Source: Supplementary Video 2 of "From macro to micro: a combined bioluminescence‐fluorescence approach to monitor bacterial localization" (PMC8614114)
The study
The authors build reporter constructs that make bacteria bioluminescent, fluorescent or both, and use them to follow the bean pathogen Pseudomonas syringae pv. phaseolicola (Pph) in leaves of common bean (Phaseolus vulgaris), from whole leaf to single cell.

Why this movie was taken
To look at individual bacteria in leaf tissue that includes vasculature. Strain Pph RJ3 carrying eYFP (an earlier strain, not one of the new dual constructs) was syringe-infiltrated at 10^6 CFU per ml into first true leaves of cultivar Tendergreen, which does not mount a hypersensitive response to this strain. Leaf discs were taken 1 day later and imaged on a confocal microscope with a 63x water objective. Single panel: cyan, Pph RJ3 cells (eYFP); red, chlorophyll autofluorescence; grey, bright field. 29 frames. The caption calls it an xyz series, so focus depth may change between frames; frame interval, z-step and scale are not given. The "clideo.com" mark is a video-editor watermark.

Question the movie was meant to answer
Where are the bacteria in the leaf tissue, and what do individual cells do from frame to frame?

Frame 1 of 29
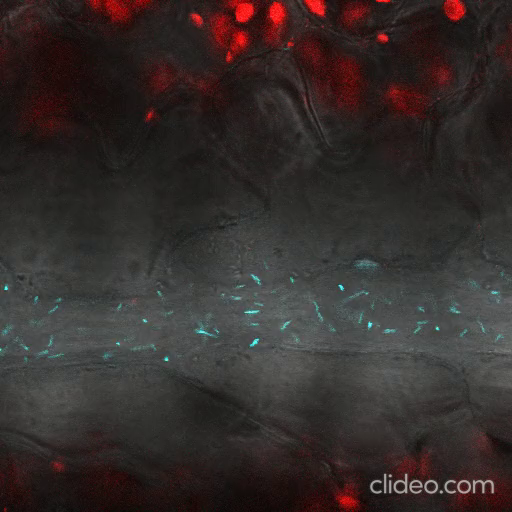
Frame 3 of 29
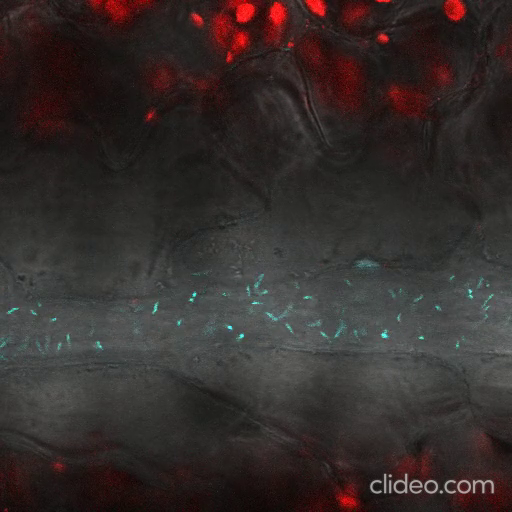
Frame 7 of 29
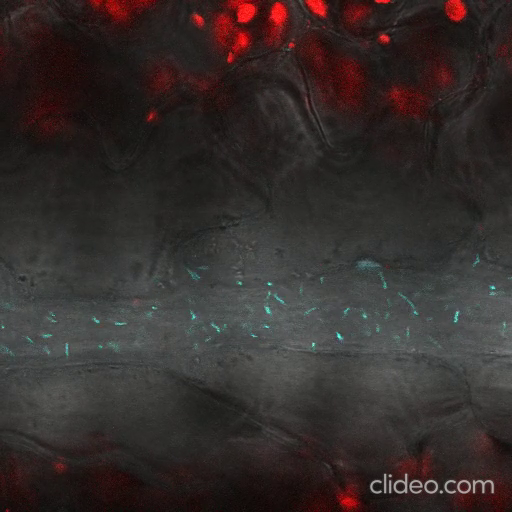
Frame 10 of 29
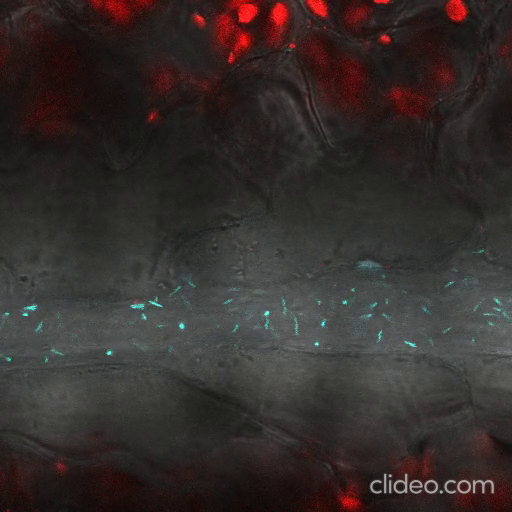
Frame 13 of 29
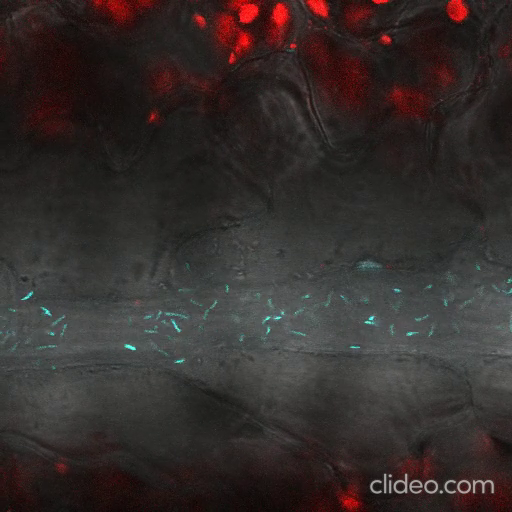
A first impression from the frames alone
Local crowding far exceeds the inoculum: the swimmers may descend from very few founders, or may have gathered here. Seen: several dozen rods lie in one thin optical section of this channel in every frame, with almost none in flanking tissue. Established: 10^6 CFU per ml averages one cell per 10^6 cubic micrometres. Inference: no scale is given, but if a rod is a few micrometres long, the imaged slice holds at most about 10^4 cubic micrometres. The local density would then be at least several thousand times the inoculum, and a channel of this size would have received about one founder or none. One day of growth from one or a few founders might account for it, but so might concentration of cells as infiltrated water evaporated, or chemotaxis toward vein-side nutrients. No clear division is visible, so the movie does not favour growth over gathering. Either way, a crowded population that is still swimming is not the sessile colony often pictured in the apoplast.

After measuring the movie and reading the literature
Bacteria in a bean vein outnumber the inoculum
In the one bean-leaf channel filmed one day after injection, bacteria are present at very roughly several hundred to ten thousand times the injected concentration in all 29 frames; a day of growth plus drying could explain this, and the movie cannot show how many cells started it or whether they gathered there.

What the claim needs most cannot be tested here. There is no scale, no day-0 view, no second bacterial colour and no mutant, so neither founder number nor growth against gathering can be decided. What follows is about one channel in one leaf disc.

In 29 of 29 frames that channel holds more bacteria than the tissue beside it: 974 detections in total, counting cells repeatedly, against 1. The median is 33 per frame. The emptiness is real at this depth, since 860 of 866 rods pasted into the flanks were recovered. Rod positions correlate only 0.13 between neighbouring frames, where static structures keep 0.96-0.98, and no common flow was resolved. That cells move is seen; that they swim by flagella is inferred. Counts decline slightly during the movie (Spearman -0.37, p = 0.047), perhaps from fading; they do not rise.

The density estimate depends on an inferred 0.3-0.48 µm per pixel and a 1-5 µm slice. It gives 660-8,400 times the infiltrated concentration, and about 260-11,200 when thresholds and frame range are included. 'At least several thousand' is therefore too strong. The cells fill about one percent of the volume or less, like a dense broth.

The best explanation, an inference, is one day of growth plus loss of infiltrated water. Doubling every 2-2.5 h gives 776-4,096-fold; others report more than 100-fold by 18 h and evaporation, in Arabidopsis. Against it, another strain gained only about 1,000-fold in bean within six days, and the upper end of my range needs faster growth or some gathering.

The founder argument fails as stated. A closed visible segment would have received 0.08-0.32 cells, but the channel is open at both sides of the frame and its cells mix. One founder is expected per 0.8-2 mm, plus immigrants. Empty flanks may simply be closed plant cells.

The other movie (0 of 1) does not repeat a crowded moving population: at three days a dense mass is nearly static, with sparse dots beside it.

The authors already report mobile cells without biofilm in xylem and denser collenchyma (Fig. 2). All three figures were opened; supplementary figure images could not be displayed. Ralstonia founder bottlenecks have been measured with barcodes. What remains new is only a rough density for one channel. Low interest.

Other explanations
1. Gathering by motility or chemotaxis as a major contributor, about 25%. For: cells move, flanks are empty though rods there would be detected, the paper reports vascular accumulation, and slow in-leaf growth elsewhere leaves a gap. Against: flanks may be cell interiors closed to bacteria; no early time point or mutant.
2. Evaporation alone, about 3%: it would need hundred- to thousand-fold shrinkage.
3. Very few founders, about 12% (overlaps growth). For: the visible segment as a cylinder would have received 0.08-0.32 cells. Against: the channel leaves the frame on both sides and cells mix; by the same arithmetic one founder is expected per 0.8-2 mm, plus immigrants. The count of a closed segment is invalid.
4. The channel was not flooded at injection and was filled later by invasion: not excluded. Spray inoculation, without infiltration, also led to vascular colonization (text; image not seen).
5. Disc cutting or mounting moved bacteria into an opened vessel, about 10%. Fig. 2B-E and Video 1 are also cut samples; only whole-leaf luminescence in Fig. 2A argues against.
6. Artefact of focus, noise or display: rejected for the band-flank contrast.

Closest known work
Nearest: PMC8614114, the source paper (opened). Same cells, vascular location, mobility and lack of xylem biofilm. Left as new: only a rough density estimate for one channel, with unmeasured scale; no biological claim.
PMC10762237 (opened): barcoded Ralstonia in tomato measures founder bottlenecks, including direct xylem inoculation. Nearest test of the founder idea; different pathogen and organ.
PMC9626588 (opened): DC3000 in Arabidopsis, more than 100-fold by 18 h, infiltrated water evaporates; different host, strain and inoculum (10^8 per ml).
PMC7521676 (opened): B728a in common bean, about 1,000-fold within six days; infiltration of 10^5 cells per ml gave about 5x10^3 cells per cm2 without a large bottleneck. Whole-leaf scale; argues for slower growth than I need.
PMC5026161 (opened): Pph RJ3 in Tendergreen increases over 8 h from 2x10^8 per ml; no cell imaging.
PMC4556710 (opened): Pph described as forming apoplastic microcolonies; motility and chemotaxis mutants.
PMC4801369 (opened): P. syringae pv. actinidiae at high numbers in kiwifruit xylem vessels; no swimming or founder analysis in the passages read.
PMC7600136 (opened): Pph growth in bean from 10^6 per ml; the curve itself was not seen.
PMC12280811, PMC3068993 (opened): Pph colonies or microcolonies in bean; no founder count in the passages read.
PMC7242079 (abstract only): Ralstonia colonization bottlenecks.

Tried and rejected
Focus travel as the cause of reshuffling: rejected by static controls. Missed rods in the flanks: rejected by pasted rods, 860 of 866 recovered. Common flow: none resolved, but flow fast relative to the frame interval is not excluded. Duplicate frames: none; every neighbouring pair has rod correlation of 0.206 or less. My earlier statement of no trend in counts was wrong: there is a weak decline. A first threshold that included image edges and watermark gave false outside counts, replaced in checks. Six of 29 frames in a check still list 4-6 'outside' objects; nearly all lie at y 220-260 just above the band or at the lower image edge, and a check finds 1 in true flank areas. Video 1 turnover outside the mass (lag-1 0.661) speaks against full turnover but is probably contaminated by chloroplasts and mass edge; left unresolved. Searches for a two-colour founder test in bean veins found none, in open papers only.

